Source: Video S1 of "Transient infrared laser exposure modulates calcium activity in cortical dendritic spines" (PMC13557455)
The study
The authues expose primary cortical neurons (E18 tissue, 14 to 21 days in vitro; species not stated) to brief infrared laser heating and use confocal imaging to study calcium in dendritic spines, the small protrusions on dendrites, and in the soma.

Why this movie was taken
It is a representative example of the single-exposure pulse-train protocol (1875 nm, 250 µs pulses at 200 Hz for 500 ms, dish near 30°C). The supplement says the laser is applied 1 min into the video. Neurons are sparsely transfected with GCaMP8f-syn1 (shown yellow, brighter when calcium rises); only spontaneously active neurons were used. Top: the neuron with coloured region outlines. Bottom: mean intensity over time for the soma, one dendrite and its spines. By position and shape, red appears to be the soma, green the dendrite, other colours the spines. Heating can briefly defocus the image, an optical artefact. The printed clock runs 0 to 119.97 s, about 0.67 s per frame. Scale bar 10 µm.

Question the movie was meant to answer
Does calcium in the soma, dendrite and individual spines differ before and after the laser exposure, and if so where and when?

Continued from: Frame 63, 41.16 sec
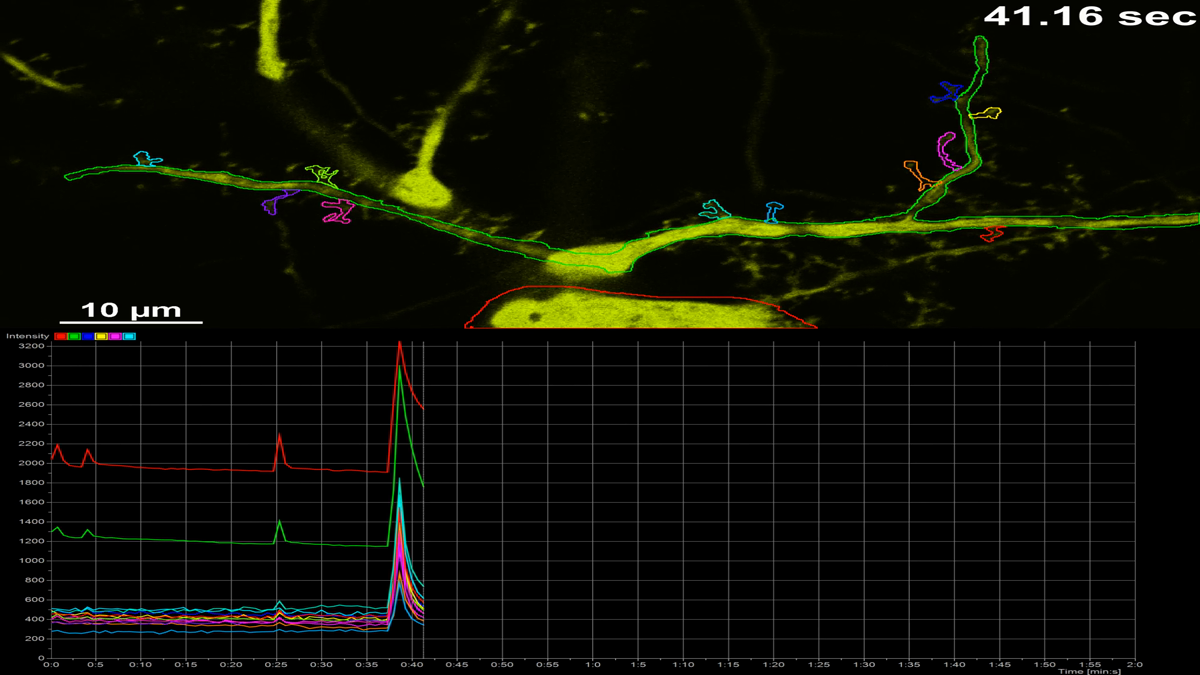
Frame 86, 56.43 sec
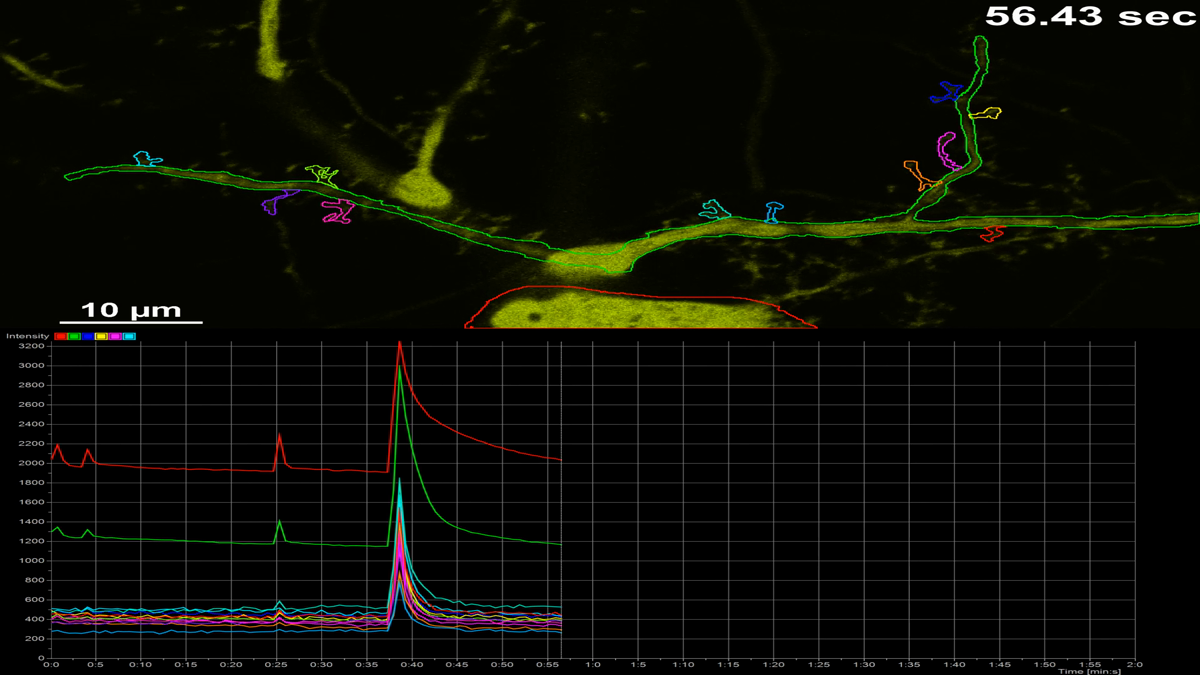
The neuron clears the burst's calcium and stays silent, but its soma has not recovered as the laser approaches. Most spines are near their pre-burst levels by about 46-48 s, so the burst leaves no obvious lasting spine calcium. The dendrite falls from 1,760 to about 1,290 by 46.5 s and 1,165 by 56.43 s, within a few percent of its earlier level. The soma drops quickly to about 2,400 by 43 s, then eases to 2,035, still roughly 125 above baseline. Its excess in this slow phase halves about every 6-7 s.

The smooth decline, without bumps, makes continued firing an unlikely cause. The soma's low surface-to-volume ratio probably slows extrusion. Mitochondria, which in other neurons take up calcium during bursts and release it later, could prolong the tail, but that is a guess.

The laser will therefore meet a soma still losing calcium, so a further fall there need not be heat-evoked; the dendrite and spines offer flatter baselines.

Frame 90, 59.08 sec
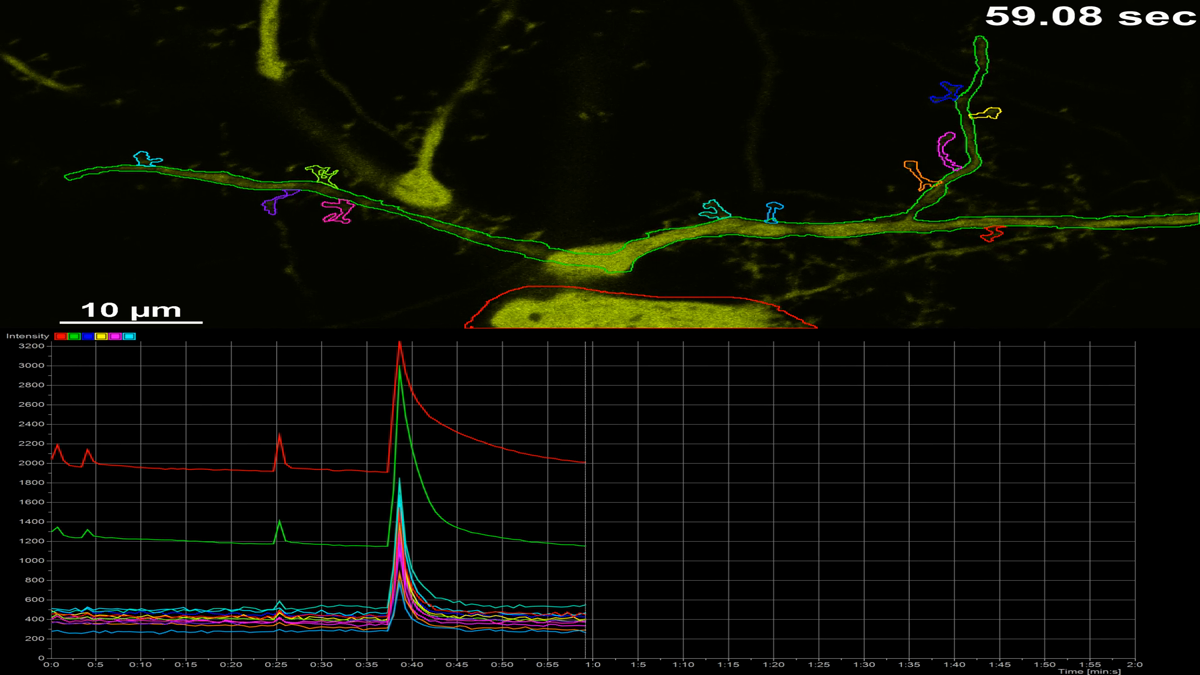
The neuron remains silent in its last second before the laser is due, and its soma is still clearing the burst's calcium. Soma signal eases from about 2,035 to 2,005 with no bump, leaving roughly 95 above its pre-burst level. That matches the halving time of 6-7 s seen earlier, so slow extrusion continues unchanged, with no sign of renewed firing.

The dendrite slips from about 1,165 to 1,150, essentially its pre-burst value. Since its baseline was fading before the burst, a little residual calcium could still be hidden in that match. The spines only fluctuate around steady levels, and dendrite and spine shapes hold, so the large calcium load caused no visible damage.

Without any response to the laser, the soma should keep falling by about 10 units per second or less, the dendrite by about half that, and the spines should stay flat. A sudden break from these courses, especially one shared across compartments, would be the informative sign.

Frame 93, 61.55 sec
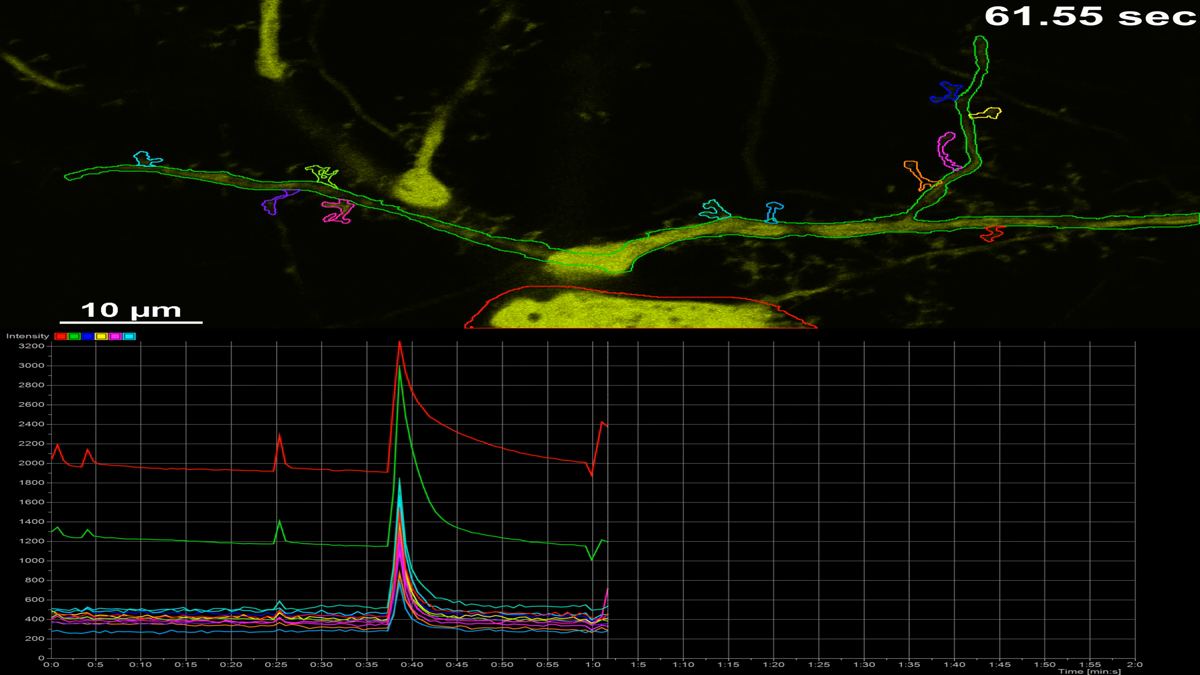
The neuron's slow calcium recovery breaks off at the expected laser time, and its compartments then diverge. At 59.75 s soma falls from about 2,005 to 1,870, dendrite from 1,150 to 1,005, and nearly every outlined spine dips. Blurred edges and the abruptness favour heat-induced defocus, and heat also dims GFP-type indicators, so this need not be calcium loss. In another study of infrared-exposed cortical neurons such dips are treated as thermal lensing [PMC13481085].

By 60.88 s the soma overshoots to about 2,430. The thick dendrite base beside it also rises, by almost a fifth, whereas the thin stretches beyond the base lie about 5% or more below their pre-laser level, so the whole-dendrite average reaches only 1,215. Most spines return near baseline. The soma's outline and dark spots change in this sample, so a shifted focal plane adds to the step, but they have largely reverted by 61.55 s while the elevation remains. Calcium entry or store release in soma and dendrite base is therefore plausible. In rat cortical neurons a similar basal rise persists without external calcium [PMC13481085].

At 61.55 s one spine doubles, from about 360 to 710, with no rise in the dendrite beside it. Local synaptic input through NMDA receptors fits. Whether heat triggered that release is unknown, and one sample cannot exclude spine movement.

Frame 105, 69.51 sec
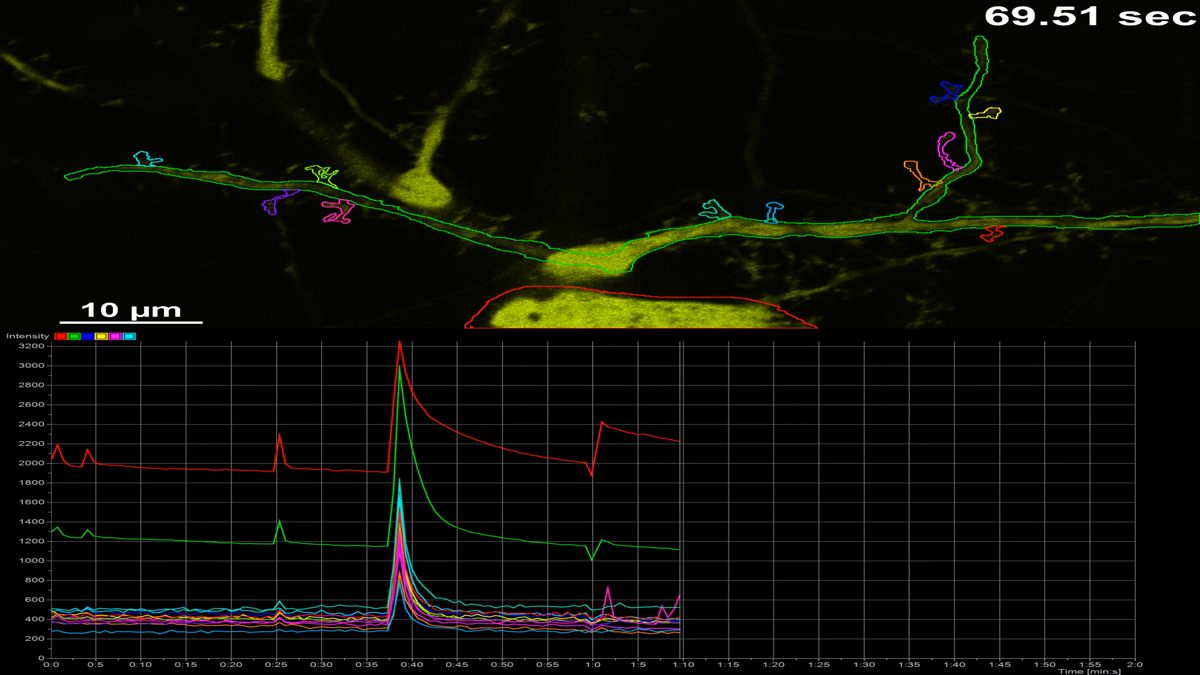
One spine becomes repeatedly active on its own while the dendrite stays quiet, even right beside it. Its calcium falls from about 710 to near baseline within a sample or two of 61.55 s, rises briefly to about 520 near 67.5 s, dips, then climbs to about 640 at 69.51 s. These returns to baseline make a lasting spine displacement less likely and favour repeated local synaptic input, probably through NMDA receptors. The spine showed no comparable isolated event before the laser. The later events follow the pulses by 7-9 s, when most heat has probably dissipated, so they would need a lasting effect on release or excitability, or could be spontaneous.

The soma declines smoothly from about 2,380 to 2,230, still some 300 above its expected course, and the thick dendrite base falls in parallel, still about a tenth above its pre-laser level. The whole-dendrite average sinks to about 1,120, below its earlier level, because the thin stretches dominate it. The soma's outline and dark spots look nearly as they did before the pulses within about 2 s, so a persistent focus shift explains little of this, and slow clearance of calcium in the thick proximal compartments fits better. Most other spines stay flat, arguing against cell-wide firing.

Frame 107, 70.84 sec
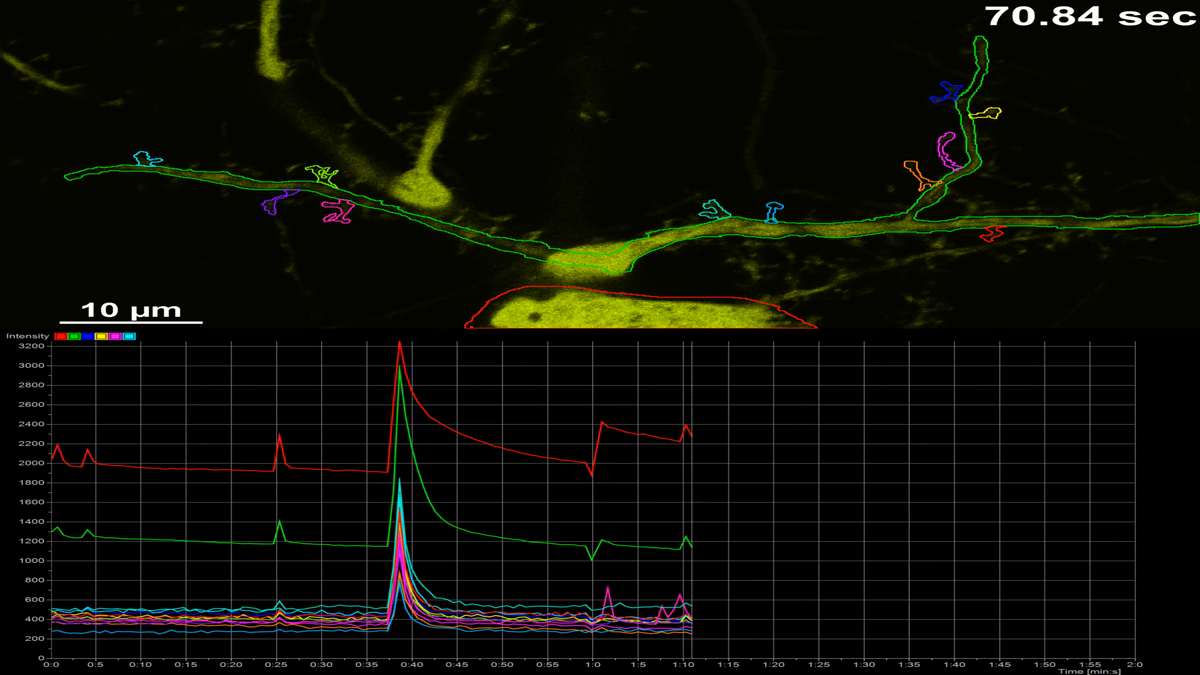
The neuron probably fires again about 10 s after the laser, its first clear cell-wide event since the exposure. At 70.18 s the soma jumps from about 2,230 to 2,395 and the dendrite from 1,120 to 1,255, and a few spines rise slightly. By 70.84 s clearance has removed much of this, leaving about 2,290 and 1,150. The one-sample rise, quick fall and unchanged outlines match the spontaneous events before the laser, so one or a few spikes opening voltage-gated channels fit best. Spike-linked calcium entry and fast clearance therefore survive the heating, and nothing in this event requires a heat trigger.

The independently active spine behaves differently: it peaks one sample earlier, then falls toward 400 as the rest of the cell rises. That supports a local synaptic source for its calcium. Its input may have come from the same wave of network activity that made the cell fire, but one spine alone is unlikely to have driven it.

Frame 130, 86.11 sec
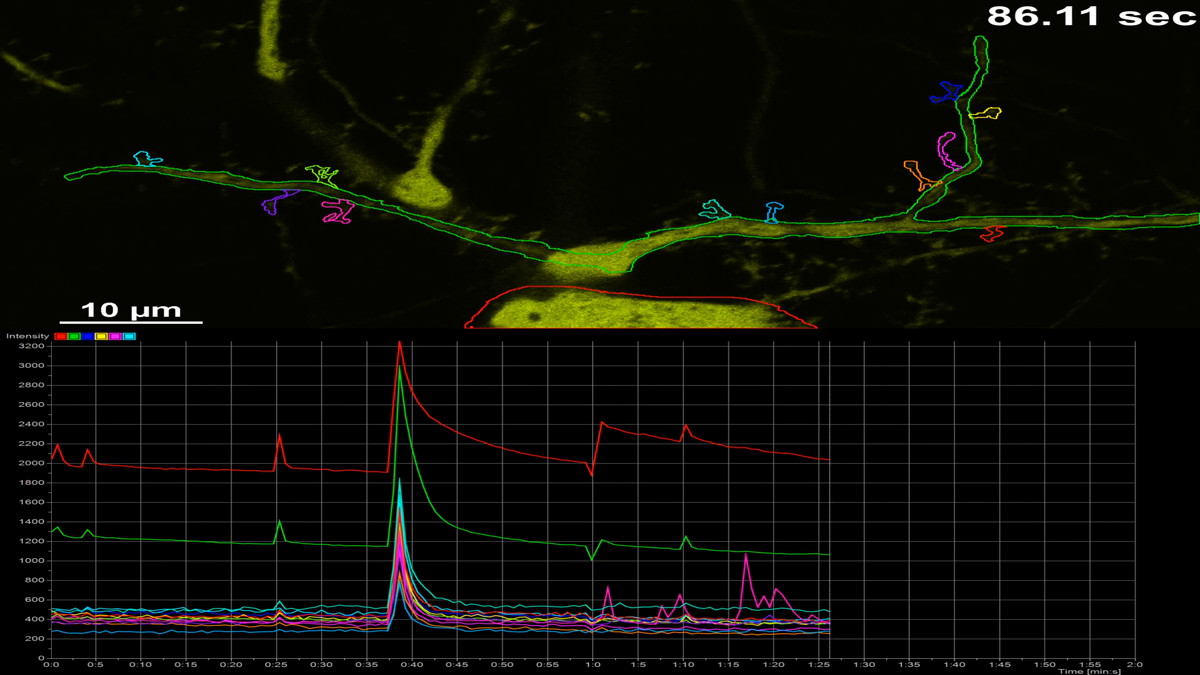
One spine has its largest isolated calcium event yet, and this time the neighbouring dendrite briefly joins in. After returning near baseline by about 73 s, the spine climbs to about 1,060 near 77 s, almost three times its resting level. In that same sample the dendrite beside it brightens by roughly a fifth to a third along about 8 µm, while soma and distant dendrite do not rise. The whole-dendrite trace averages this away. Calcium could spread through the spine neck, or strong local depolarisation could open channels in the dendrite itself. Both lobes inside the outline fill, whereas earlier events were mainly in the lobe nearer the dendrite, so the outline may enclose two spine heads.

The spine then flickers between 500 and 720 until about 81 s and, apart from a last small bump near 84 s, settles back to baseline. During this flicker the dendrite is quiet again, so calcium stays in the spine. A second outlined spine about 4 µm along the same branch brightens by about a third near 79.5 s, which suggests clustered synaptic input, probably through NMDA receptors. Starting some 16 s after the laser, none of this need be heat-evoked.

The soma meanwhile falls smoothly from about 2,290 to 2,040, still slightly above its pre-laser level, and the thick dendrite base with it. That favours slow calcium clearance. The whole-dendrite trace drifts to about 1,065, with no sign of further cell-wide firing.

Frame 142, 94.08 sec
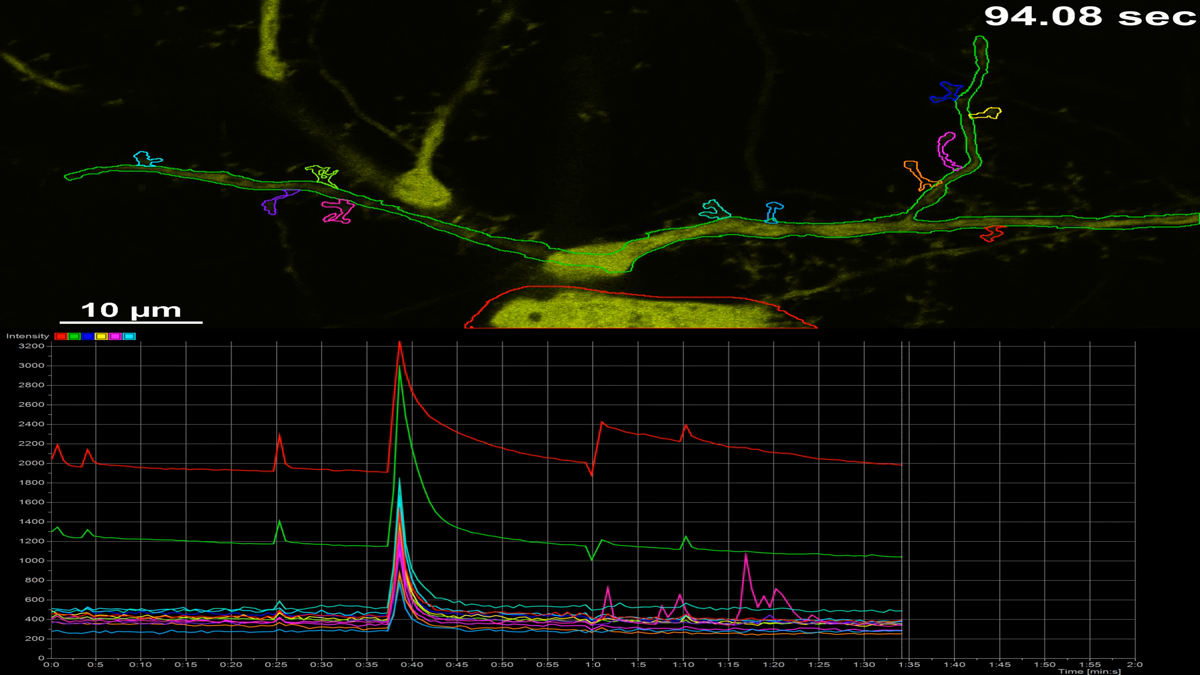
The neuron shows no cell-wide firing and its active spine has gone quiet, but a different stretch of dendrite signals alone. Near 90.8 s the distal dendrite, on the opposite side of the soma from the active spine, brightens by about 60% over at least 7 µm and is nearly back within two samples. Soma and the other branches do not follow, and the whole-dendrite trace barely registers it. Local synaptic input, perhaps with voltage-gated channels opening in that segment, is the likeliest cause; a thin process crossing there is possible. From 86 to 94 s the active spine stays near 350-380, and no other outlined spine shows a distinct transient, so its volley of input has stopped for now.

The soma keeps declining smoothly, from about 2,040 to 1,980, now just below its value right before the laser. That value still contained burst calcium, so this is not full recovery: the fading baseline would probably lie nearer 1,850-1,900 by now. The remaining excess also seems to shrink more slowly than the 6-7 s halving after the burst, though the uncertain baseline makes this rough. Slowed extrusion or a small continuing calcium leak could explain it; a residual focus shift is less likely because the soma's pattern is close to its pre-laser appearance. The whole-dendrite average only slips from about 1,065 to 1,045, so nothing indicates lasting calcium elevation there.

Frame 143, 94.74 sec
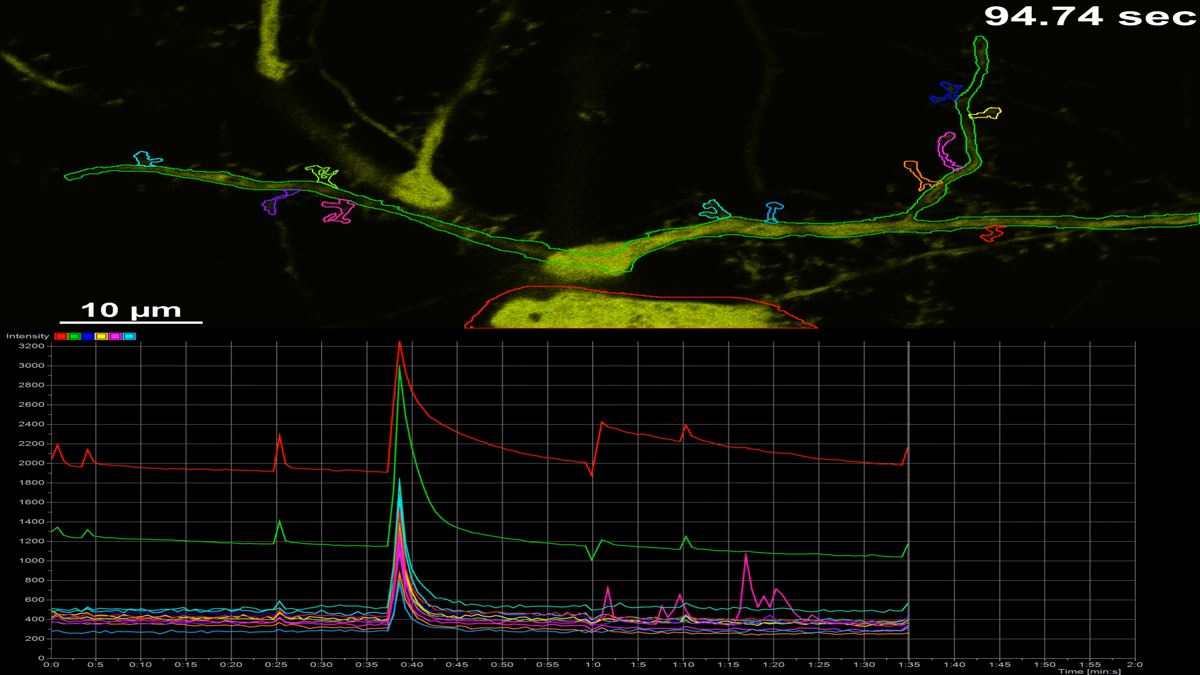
The neuron is probably firing again, its second clear cell-wide event since the laser, after about 24 s without one. In one sample soma calcium jumps from about 1,980 to 2,165 and dendrite calcium from about 1,045 to 1,170, while several spine traces rise together, the highest from about 490 to 550. Unoutlined protrusions along the proximal dendrite also stand out slightly more. The soma keeps its outline and dark spots, so a focus shift is unlikely, and one or a few spikes opening voltage-gated channels throughout the cell fit best.

The spine that was active alone shows no outsized rise, so this event looks cell-wide rather than local. The gains, roughly 9% in soma and 12% in dendrite, fall within the pre-laser range, and at 35 s after the pulses they need no heat trigger. Calcium may still be climbing, so this sample cannot yet separate a brief event from the start of a larger burst.

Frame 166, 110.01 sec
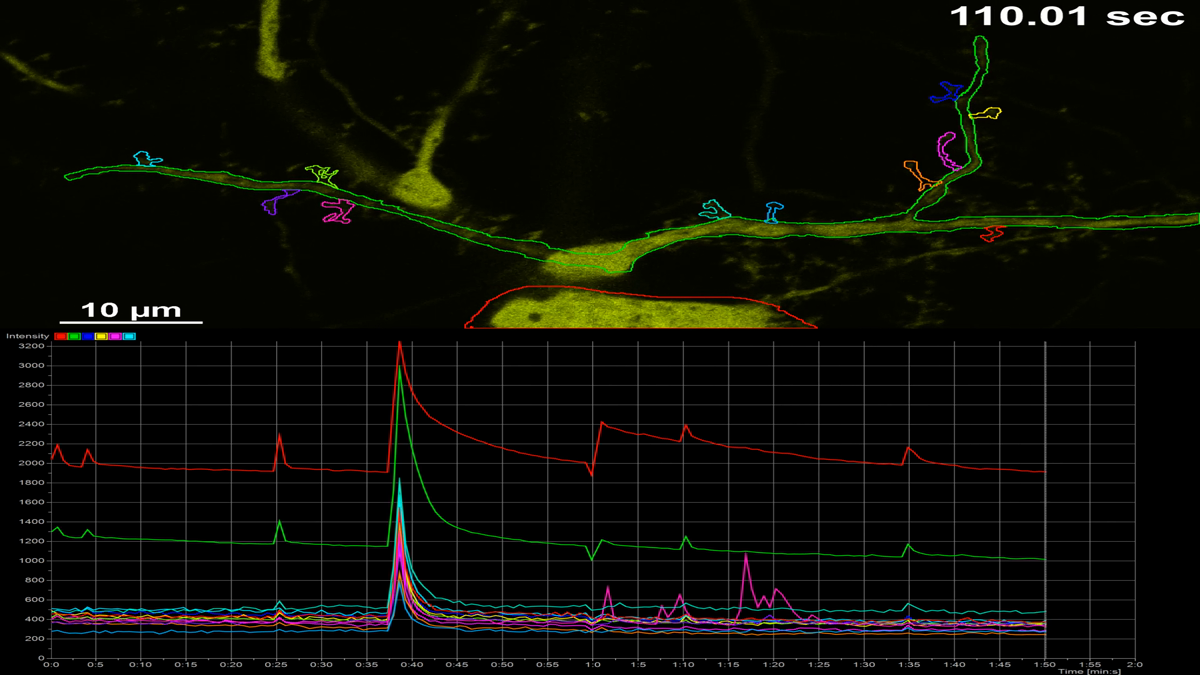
The neuron's second post-laser event proves brief rather than the start of a burst. Calcium peaks at 94.74 s and is cleared without a second cell-wide rise: by about 97.4 s the soma has fallen from 2,165 to roughly 2,010 and the dendrite from 1,170 to about 1,060, and the highest spine returns from about 550 to below 500. The soma takes several samples to recover, whereas the 25 s event lost most of its gain in one. An extra spike or two could explain this, and the movie's first event also decayed gradually, so it does not establish heat-slowed extrusion.

The distal dendrite segment that signalled alone at 90.8 s does so again, by about a third near 96 s and by more than half near 100.7 s, while soma and other branches stay flat or keep declining. Repeated input to that segment fits. After about 101.5 s the whole cell is silent. By 110.01 s the soma reaches about 1,910, near its pre-burst level, which argues against a large lasting calcium rise. The whole-dendrite average slides to about 1,015, roughly continuing its pre-laser fade. The locally active spine has now been quiet for some 25 s, so its post-laser activity was a transient cluster, with no demonstrated link to heating.

